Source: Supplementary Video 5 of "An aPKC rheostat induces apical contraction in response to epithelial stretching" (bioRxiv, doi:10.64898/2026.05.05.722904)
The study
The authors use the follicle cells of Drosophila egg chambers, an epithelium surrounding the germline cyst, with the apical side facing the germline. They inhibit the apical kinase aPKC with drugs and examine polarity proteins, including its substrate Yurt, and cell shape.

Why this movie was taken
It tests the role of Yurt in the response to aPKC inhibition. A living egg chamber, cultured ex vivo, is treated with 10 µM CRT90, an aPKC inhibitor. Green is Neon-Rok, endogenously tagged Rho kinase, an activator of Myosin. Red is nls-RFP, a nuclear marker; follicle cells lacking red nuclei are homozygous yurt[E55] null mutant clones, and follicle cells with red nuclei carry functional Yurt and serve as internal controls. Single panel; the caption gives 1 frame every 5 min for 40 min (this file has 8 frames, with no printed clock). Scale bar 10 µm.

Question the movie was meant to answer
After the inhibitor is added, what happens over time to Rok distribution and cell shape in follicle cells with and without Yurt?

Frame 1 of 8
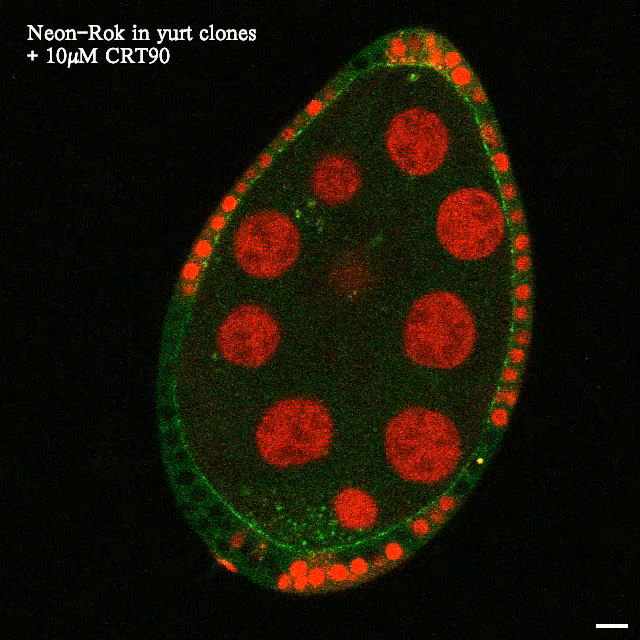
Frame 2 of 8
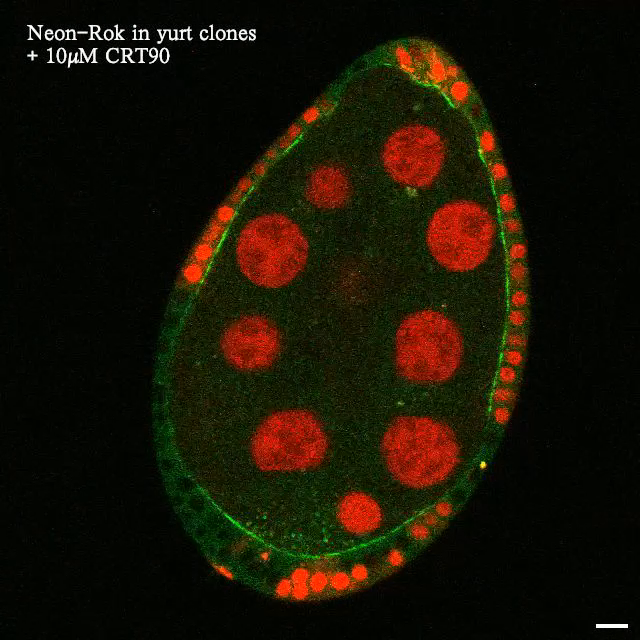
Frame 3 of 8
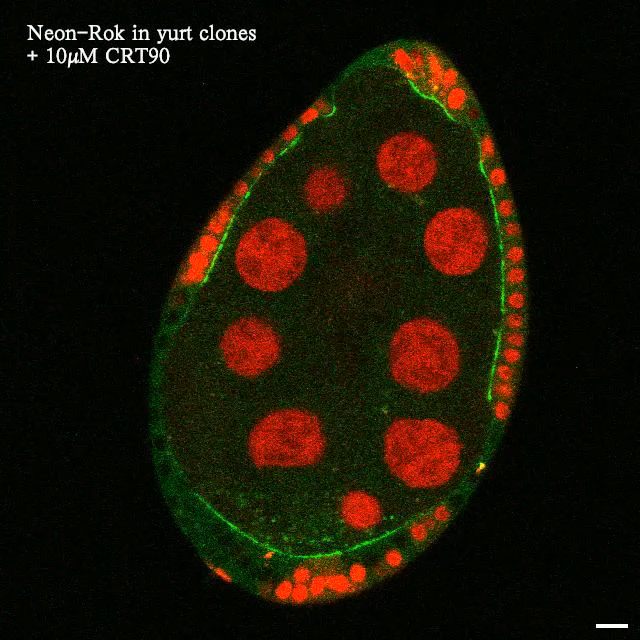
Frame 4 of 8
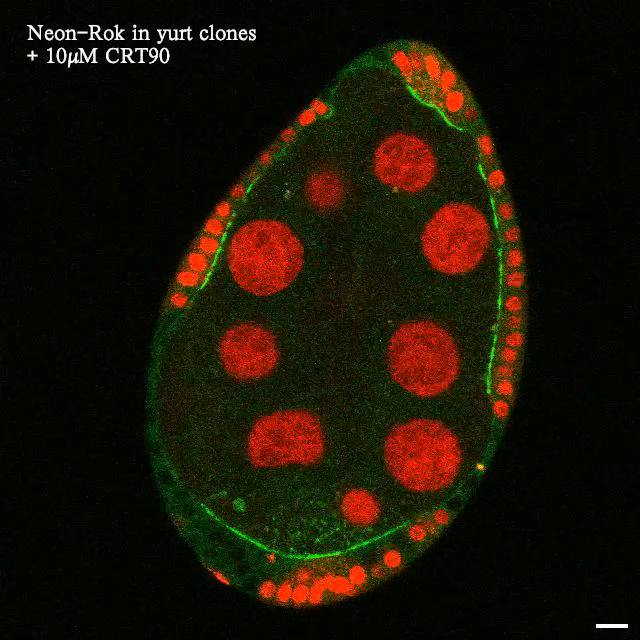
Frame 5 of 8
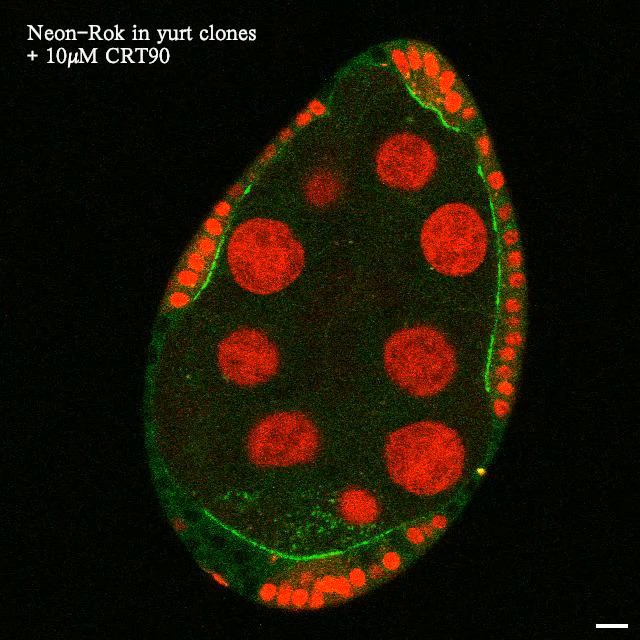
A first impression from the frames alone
Mutant cells lose existing apical Rok, rather than merely failing to gain it. Seen: the clones start with an apical Neon-Rok line, and it has faded in the flank clones by frame 2, before most of the thinning, then stays indistinct. Control neighbours move in the opposite direction. Inference: aPKC inhibition may have two opposing effects, removing an aPKC-dependent (perhaps Crumbs-dependent) pool of apical Rok while releasing Yurt to recruit a larger one. Without Yurt only the loss would be seen. Dilution by stretching could contribute, but a fade preceding most thinning suggests it is not the whole cause.

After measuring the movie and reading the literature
One Yurt-lacking patch loses apical Rho kinase
In one of two Yurt-lacking flank patches measured in a single drug-treated fly egg chamber, a faint line of Rho kinase on the inner cell surface disappears as the cells are pulled thin, but the other patch shows no clear early fade, cells at the broad end keep a bright line, and some Yurt-carrying cells lose theirs too.

The movie asks whether follicle cells need Yurt to gather Rho kinase (Rok) on their apical surface when aPKC is inhibited. The authors say yurt mutant cells "did not accumulate" it. The first reader saw more: mutants start with an apical line and lose it.

First, what could not be tested. There are no vehicle-treated yurt clones, no z-stacks and no second egg chamber among the movies opened, so cause and mechanism are open. The comparisons that could be made within this chamber go against a Yurt-specific or drug-wide loss.

The fade is seen in 1 of 2 flank clones. After unrolling the epithelium, the left-flank clone has a fitted line of about 81 units, 32 in frame 2 and near zero to 20 after that, while thickness goes to 87% and then about 53%. Spreading a constant amount per cell would leave about 48 in frames 3-8; the fit gives 8, and 1-23 with other blur settings. Added test lines were detected. So dilution alone is disfavoured, if cell volume is constant and the section is the same.

Several measurements weaken this. An earlier, less stable fit showed no fade in part of this clone. The raw peak above germline falls only about 30% and 10% in frame 2 in its two halves, and ends at about 60-70%. The upper part of the clone had no secure line at the start. The right-flank clone thins as much without a clear early fade. Broad-end cells with dark nuclei, not thinned, keep a bright line, though oocyte cortex or overlapping wild-type cells may contribute. Yurt-carrying anterior-left cells gain and then lose their line at constant thickness. Between frames 1 and 2 the chamber shifts about 8 pixels and new nuclei enter the section, exactly when most of the fade occurs.

My best reading is stretch-coupled loss, with some failure of retention (about 40%); a plane or resolution effect is close behind (35%). Removal of an aPKC-dependent Rok pool is least supported among the biological ideas (10%), since published work suggests such phosphorylation releases Rok from membranes.

Fig. 5A,B displays the before and after images without noting the starting line. The nearest paper opened shows that stretch dilutes other apical proteins in follicle cells. What is left as new is one clone whose Rok may fall faster than that: a caution about "fails to accumulate", not an established finding.

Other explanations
1. Plane change or limited resolution (about 35%). For: frame 1-2 shift with nuclei newly in section, model dependence in thin cells, right flank disagrees. Against: the left-flank line stays low through frame 8 and injected lines are detected.
2. aPKC inhibition removes an aPKC-dependent Rok pool normally masked by Yurt (first reader; about 10%). For: early fitted loss beyond dilution. Against: dark-nucleus broad-end cells keep a line (oocyte cortex or overlapping wild-type cells may contribute); no vehicle control; published work suggests aPKC/Pak1 phosphorylation releases Rok, so inhibition should increase it.
3. General waning of apical Rok (about 10%). For: control lines fall after frames 3-4 and some vanish. Against: the left-flank fade is earlier.
4. Pure dilution (about 5%). For: raw peak minus germline ends at roughly 0.6-0.7 of frame 1, not far from 0.53. Against: fitted L is below prediction in all four settings, assuming constant cell volume.

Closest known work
Nearest: PMC5868995 (opened, passages): stretching of follicle cells dilutes apical Crumbs, Expanded, Kibra and Merlin; Myosin II level does not change. Same: apical protein falls in stretched follicle cells. Differs: natural stretch, other proteins, no yurt mutants or drug. Left as new: Rok falling in one stretched yurt clone, possibly beyond dilution.
PMC8282337 (opened, passages): Yurt raises apical Myosin in follicle cells, aPKC opposes it; no live Rok in yurt clones in passages read.
PMC7008249 (opened, passages): Crumbs effectors lower Rok membrane residence; Pak1 can dissociate Rok, aPKC proposed similarly; salivary gland; opposite sign to the first reader's idea.
PMC3562440 (abstract only): Crumbs/aPKC anisotropy and Myosin cable.
Six searches returned no title or abstract opening reporting Rok loss in yurt clones.

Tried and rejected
The first line fit was unstable in thin cells, with CIs spanning zero to over 100, and did not show the fade in cols 300-350; I replaced it after seeing this with a two-edge fit plus signal injection, so the choice of model was not blind. Global bleaching: not supported by steady germline green. Pure dilution: disfavoured in four of four settings. Movie S4 judged by eye only. Cells were not tracked; regions are fixed outline columns and cells may slide between them. The anterior-tip clone was not analysed. A rise at the broad end was claimed and withdrawn because its frame 1 fit is poor.

